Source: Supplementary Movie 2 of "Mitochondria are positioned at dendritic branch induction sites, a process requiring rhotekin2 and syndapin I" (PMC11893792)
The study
The authors film living cultured rat hippocampal neurons while their dendrites are developing. They follow dendrite shape and mitochondria together, and test what the proteins rhotekin2 and syndapin I do by knocking them down with RNAi.

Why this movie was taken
It is the rhotekin2 RNAi example, to be compared with a scrambled-RNAi control neuron (Supplementary Movie 1). The neuron was transfected on day 4 in culture and filmed on day 7. Red is farnesylated mCherry, which marks the plasma membrane and so the cell's outline. White is MitoTracker, which marks mitochondria. For a 120 s analysis window, mitochondria are also drawn as reconstructed spots with coloured trajectories (Imaris software). Spinning disc 3D imaging; the methods give one z-stack every 10 s as standard. The movie is an animation played at 24 frames/s, so many frames are in-between or repeated; no clock is printed. The white line starting at point 1 is labelled 3 µm. Points 1 and 2 are software overlays, not cell structures; the purpose of point 2 is unsure.

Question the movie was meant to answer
In a rhotekin2-knockdown neuron, where are the mitochondria and how do they move relative to any changes in dendrite shape?

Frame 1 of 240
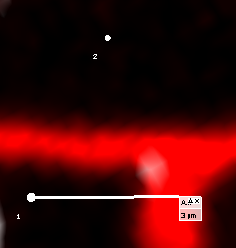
The system is a stretch of developing dendrite from a hippocampal neuron, three days after RNAi against rhotekin2 was introduced. Farnesylated mCherry outlines a shaft a little under 1 µm thick that joins a thicker process at a junction. Dendrites typically grow new branches when actin assembly pushes out membrane, helped by curvature-shaping proteins such as the F-BAR protein syndapin I; microtubules may then stabilise the protrusion. Mitochondria travel on microtubules by kinesin and dynein and can be anchored where ATP and calcium buffering are needed. Rhotekins are known as Rho-GTPase effectors, so rhotekin2 could plausibly link membrane or cytoskeleton to mitochondrial positioning. The knockdown tests whether mitochondria and dendrite shape changes still coincide without it.

At the start, one compact MitoTracker-labelled mitochondrion, well under 1 µm across, sits at the inner corner of the junction, while the rest of the visible shaft has no detectable one. The shaft's free side, facing point 2, is smooth, with no clear protrusion yet. MitoTracker signal at the field's edges lies outside the mCherry outline and probably belongs to untransfected neighbours, since the dye enters all cells. One frame cannot show whether the junction mitochondrion is anchored or merely passing, nor can it reveal a knockdown effect.

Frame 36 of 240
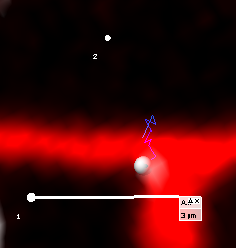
The system cannot yet be said to have changed or stayed still: the mCherry outline and the MitoTracker body, still at the inner corner of the junction, are an exact repeat of the first stack, so only the analysis has advanced. It marks the mitochondrion with a spot that has taken one step of about 0.1 µm. Because the fluorescence was not updated alongside, this step can be neither confirmed nor ruled out as movement of the organelle.

The track drawn ahead probably summarises the whole 120 s window. If it starts beside the spot, the mitochondrion will cross the shaft toward its free side, reaching about 1 µm away in short, zigzag steps, then drift partly back. That would argue against rigid anchoring. Net progress near 0.01 µm/s is far slower than typical motor-driven runs in neurons (roughly 0.1–1 µm/s), so brief, opposed motor pulls, loose tethering or movement of the dendrite itself could each explain it. Whether the membrane changes shape along that path is still to be seen.

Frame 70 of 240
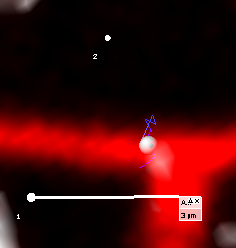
The mitochondrion is making a short local shift at the junction rather than travelling along the dendrite. Its spot follows the start of the track, which confirms the direction inferred earlier, and moves about 0.4 µm toward the free side. The MitoTracker-labelled body itself advances by only about 0.15 µm, so the spot probably overstates the transport.

Part of this shift may be passive, because the corner of the junction moves slightly the same way as the thicker process narrows on that side. Brief motor pulls against a loose tether could explain the rest.

The mitochondrion also briefly stretches down the thicker process, then draws back up, leaving a faint, separate MitoTracker patch behind. This may be a thin tubule, only partly detected, or a small fragment; fission is not established.

The shaft's membrane changes its thickness slightly, but no distinct protrusion forms ahead of the mitochondrion. Without the control, none of this can be attributed to rhotekin2 loss.

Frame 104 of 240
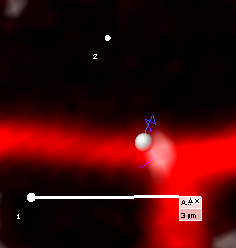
The mitochondrion stays at the junction but changes shape, first stretching and then gathering itself across the base of the shaft. It extends a faint MitoTracker tail down the thicker process, toward where the separate patch had been, and the tail then disappears as its upper end advances about 0.2 µm to the shaft's free edge. The near-continuous tail makes a partly detected tubule more likely than a fission fragment for that earlier patch. Pulling in one end while the other advances would fit opposed motor pulls on a tethered organelle, although rotation or a change in depth could look similar.

The dendrite does not protrude toward the mitochondrion. The membrane on the free side instead dips slightly at the junction, so part of the mitochondrion's apparent approach comes from the dendrite's own shape change. A faint mCherry bulge there does not persist. The spot's small sideways step toward the shaft is not matched by the MitoTracker body, so there is still no sustained transport along the dendrite.

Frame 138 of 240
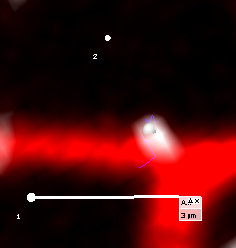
The mitochondrion now really crosses the base of the shaft, leaving the inner corner for the free side. Its MitoTracker-labelled body advances by about 0.3 µm, roughly as far as the spot, over two successive stacks, so the track now reflects displacement as well as shape change. The trailing tail stays withdrawn, while the body becomes longer and tilts from the free edge back toward the thicker process. That fits a short motor-driven shift or a pivot about a tether.

Between the last two stacks the body's summed MitoTracker signal roughly triples and its outline doubles in area, which argues against simple compaction. Movement in depth, overlap with a second mitochondrion, higher membrane potential or imaging variation could each contribute, and a single bright stack cannot separate them.

The membrane does not move with it: the free edge of the thicker process recedes slightly, and no protrusion is visible around the mitochondrion's tip, although the MitoTracker signal could hide a small bulge. Passive carriage by the dendrite is therefore less likely than before.

A second MitoTracker-labelled body appears at the far end of the visible shaft, faintly first and then moderately. It spreads beyond the shaft's width and no approach along the dendrite is seen, so it may lie in a neighbouring cell's overlapping process rather than in this dendrite.

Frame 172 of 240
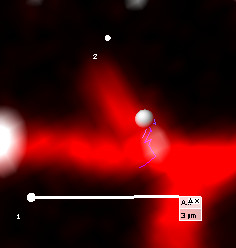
The dendrite now pushes out a new protrusion right where the mitochondrion had reached the free edge. It begins as a short, dim mCherry-labelled bulge beside the mitochondrion's tip, about 0.8 µm high, and one stack later extends to roughly 1.4 µm, toward point 2. With the standard 10 s between stacks, that is about 0.07 µm/s, within the range of actin-driven filopodia in neuronal growth cones (roughly 0.055–0.09 µm/s, PMC5626553). Outgrowth therefore fits better than an existing process moving into view, though that remains possible.

The mitochondrion precedes the protrusion but does not enter it. As the bulge appears, the MitoTracker-labelled body shortens, draws back about 0.2 µm and returns to the brightness it had before its one bright stack, then stays at the base. The flash was therefore brief and gives no sign of lasting activation or of damage. The spot steps onto the base of the protrusion without any matching MitoTracker signal, so it should not be read as entry. Opposed motor pulls or a slack tether could explain the recoil.

The second MitoTracker body brightens nearly 3 µm away but does not approach. Protrusion can therefore still begin near a mitochondrion in this knockdown neuron; whether the pairing lasts is the next test.

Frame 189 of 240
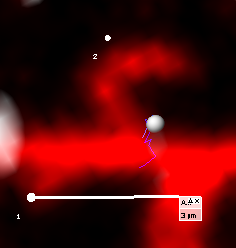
The new protrusion keeps growing without a detectable mitochondrion inside it. Its mCherry-labelled membrane lengthens from about 1.4 to at least 2.5 µm, and the distal half hooks sideways, back over the junction and nearly parallel to the dendrite. Rapid lengthening with sharp bending suggests a flexible, actin-rich filopodium-like process rather than a microtubule-stiffened branch, although a distal segment swinging into the imaged depth would look similar.

The dendrite also starts a second, shorter mCherry-labelled bulge, about 0.6 µm high, on the opposite side of the shaft, not far from the second MitoTracker body. Protrusive activity is thus not confined to the first site.

The mitochondrion stays at the base but loses almost 90% of its MitoTracker signal in one stack, leaving a faint patch at the free edge and another at the inner corner. These could be ends of one stretched organelle, so fission is not established. The second MitoTracker body dims only slightly, so a field-wide loss of signal does not explain the fading; a local change in depth, masking by the overlying mCherry or lower membrane potential remain possible.

The spot moves about 0.2 µm away from the protrusion's base, so neither marker nor dye supports entry. Here, nearby mitochondrial presence accompanies initiation, but continued extension does not require the mitochondrion to follow.

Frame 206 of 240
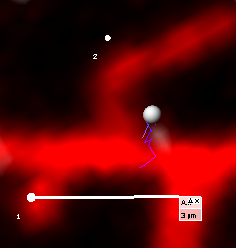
The protrusion extends further and its hook straightens, with the distal half swinging away from the dendrite. The mCherry-labelled membrane now measures at least 3.7 µm and leaves the field, so its tip is unseen. With the standard interval, this step is one 10 s stack. A gain of over 1 µm, at least 0.1 µm/s, exceeds the average extension rates reported for growth-cone filopodia (roughly 0.055–0.09 µm/s, PMC5626553), so part of it is probably a bent process unfolding or swinging into the imaged depth.

The mitochondrion still does not follow. Its MitoTracker patch at the free edge recovers a little signal and shifts outward by only about 0.1 µm, remaining 0.8 µm or so beside the protrusion's base, and the inner-corner patch disappears. Partial recovery favours a change in depth or masking over irreversible loss of membrane potential. The spot moves outside the mCherry outline, so it marks no transport.

The opposite protrusion lengthens to roughly 1 µm, while the second MitoTracker body close to it now fades almost completely. That resembles the first pairing, but the body's uncertain ownership leaves coincidence possible.

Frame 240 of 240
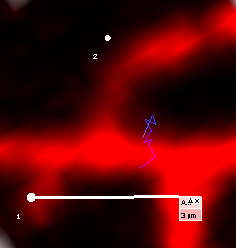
The protrusion outlasts the mitochondrial signal at its base. By the end it still extends beyond the field. Its mCherry-labelled base brightens but stays about 0.8–1 µm wide, while the stem above it dims and appears thinner and the distal part brightens, so it tapers from a wedge-shaped foot. Membrane redistribution along the process could produce this, but a tilt in depth would look the same; the base itself has not broadened.

The mitochondrion never visibly enters. Its MitoTracker patch draws back toward the dendrite by about 0.1 µm, then becomes undetectable; departure in depth, dye fading or lost membrane potential are all possible. The spot jumps back to the shaft, ending only about 0.6 µm from its start, before it vanishes with the end of the track. The second MitoTracker body is also no longer visible. The opposite protrusion lengthens to about 1.4 µm, then dims and appears shorter, as exploratory protrusions often do, so its fate is open.

In this cell, then, a nearby mitochondrion precedes outgrowth but does not follow it, and its signal at the base does not last. Weakened coupling after rhotekin2 loss would fit, but only comparison with control neurons can show that.

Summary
In developing dendrites, actin assembly and membrane-curving proteins such as syndapin I push out protrusions, while motors and tethers position mitochondria that supply ATP and buffer calcium. Here, in a rhotekin2-RNAi neuron, one MitoTracker-labelled mitochondrion lies at a dendritic junction (frame 1; the fluorescence then repeats the same stack until frame 52). It shifts, stretches and withdraws a tail while the dendrite stays largely smooth (frames 53–104). By frame 138 (about 70 s after the first tracked position, at the standard 10 s per stack) it has crossed the base of the shaft to the free edge, roughly 0.6 µm from its start, probably by short motor pulls against a tether. An mCherry-labelled protrusion then emerges beside it (frame 155, about 80 s), reaches 1.4 µm (frame 172, about 90 s), hooks sideways at 2.5 µm (frame 189, about 100 s) and straightens to at least 3.7 µm (frame 206, about 110 s). The mitochondrion stays behind, fades abruptly at frame 189 and is undetectable at the end, whereas the protrusion remains. A shorter protrusion starts on the opposite side at frame 189, reaches about 1.4 µm and then shrinks or tilts away.

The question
The movie answers the descriptive question partly. The tracked mitochondrion stays at the junction and makes submicron, back-and-forth moves without sustained transport along the dendrite (frames 53–138). It reaches the free edge before a protrusion starts nearby (frames 138–172), but does not visibly enter or follow it (frames 172–240). Position and initiation therefore coincide only briefly, and extension proceeds without detectable mitochondrial signal inside. The spot overstates motion at times and leaves the mCherry outline late, so the dye is the safer evidence. Fading leaves the final position unknown. In two scrambled-RNAi examples (Supplementary Movies 1 and 3), MitoTracker signal is still present at the protrusion's base in the last stack; in Movie 1 that body keeps about three-quarters of its starting signal. The contrast fits weakened retention after rhotekin2 loss, but with one event here and two control examples it cannot establish the cause.

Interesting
The mitochondrion brightens about threefold on reaching the free edge, for a single stack (frame 138), then returns to its earlier level and recoils as the protrusion appears. This could reflect overlap with another mitochondrion, a change in depth or membrane potential; confidence is low, because the control mitochondrion's signal also varies more than twofold between stacks. A matrix-targeted fluorescent protein imaged with a potential-sensitive dye would separate position from potential.

The protrusion first grows at about 0.07 µm/s, within published rates for growth-cone filopodia (PMC5626553), then hooks and straightens between consecutive stacks about 10 s apart (frames 189–206), gaining length faster than those rates. It is probably a flexible, actin-rich process without stiff microtubules that partly unfolds; confidence is moderate, since a swing in depth could contribute. Faster 3D imaging with LifeAct and the microtubule plus-end marker EB3 would test this.

The protrusion's base, about 0.8 µm beside the mitochondrion's track, brightens late without broadening while its stem dims and thins (frames 224–240). Whether this is early consolidation into a branch or a tilt is open, and confidence is low. Filming for hours, with labelled microtubules and syndapin I, would show whether the branch persists.

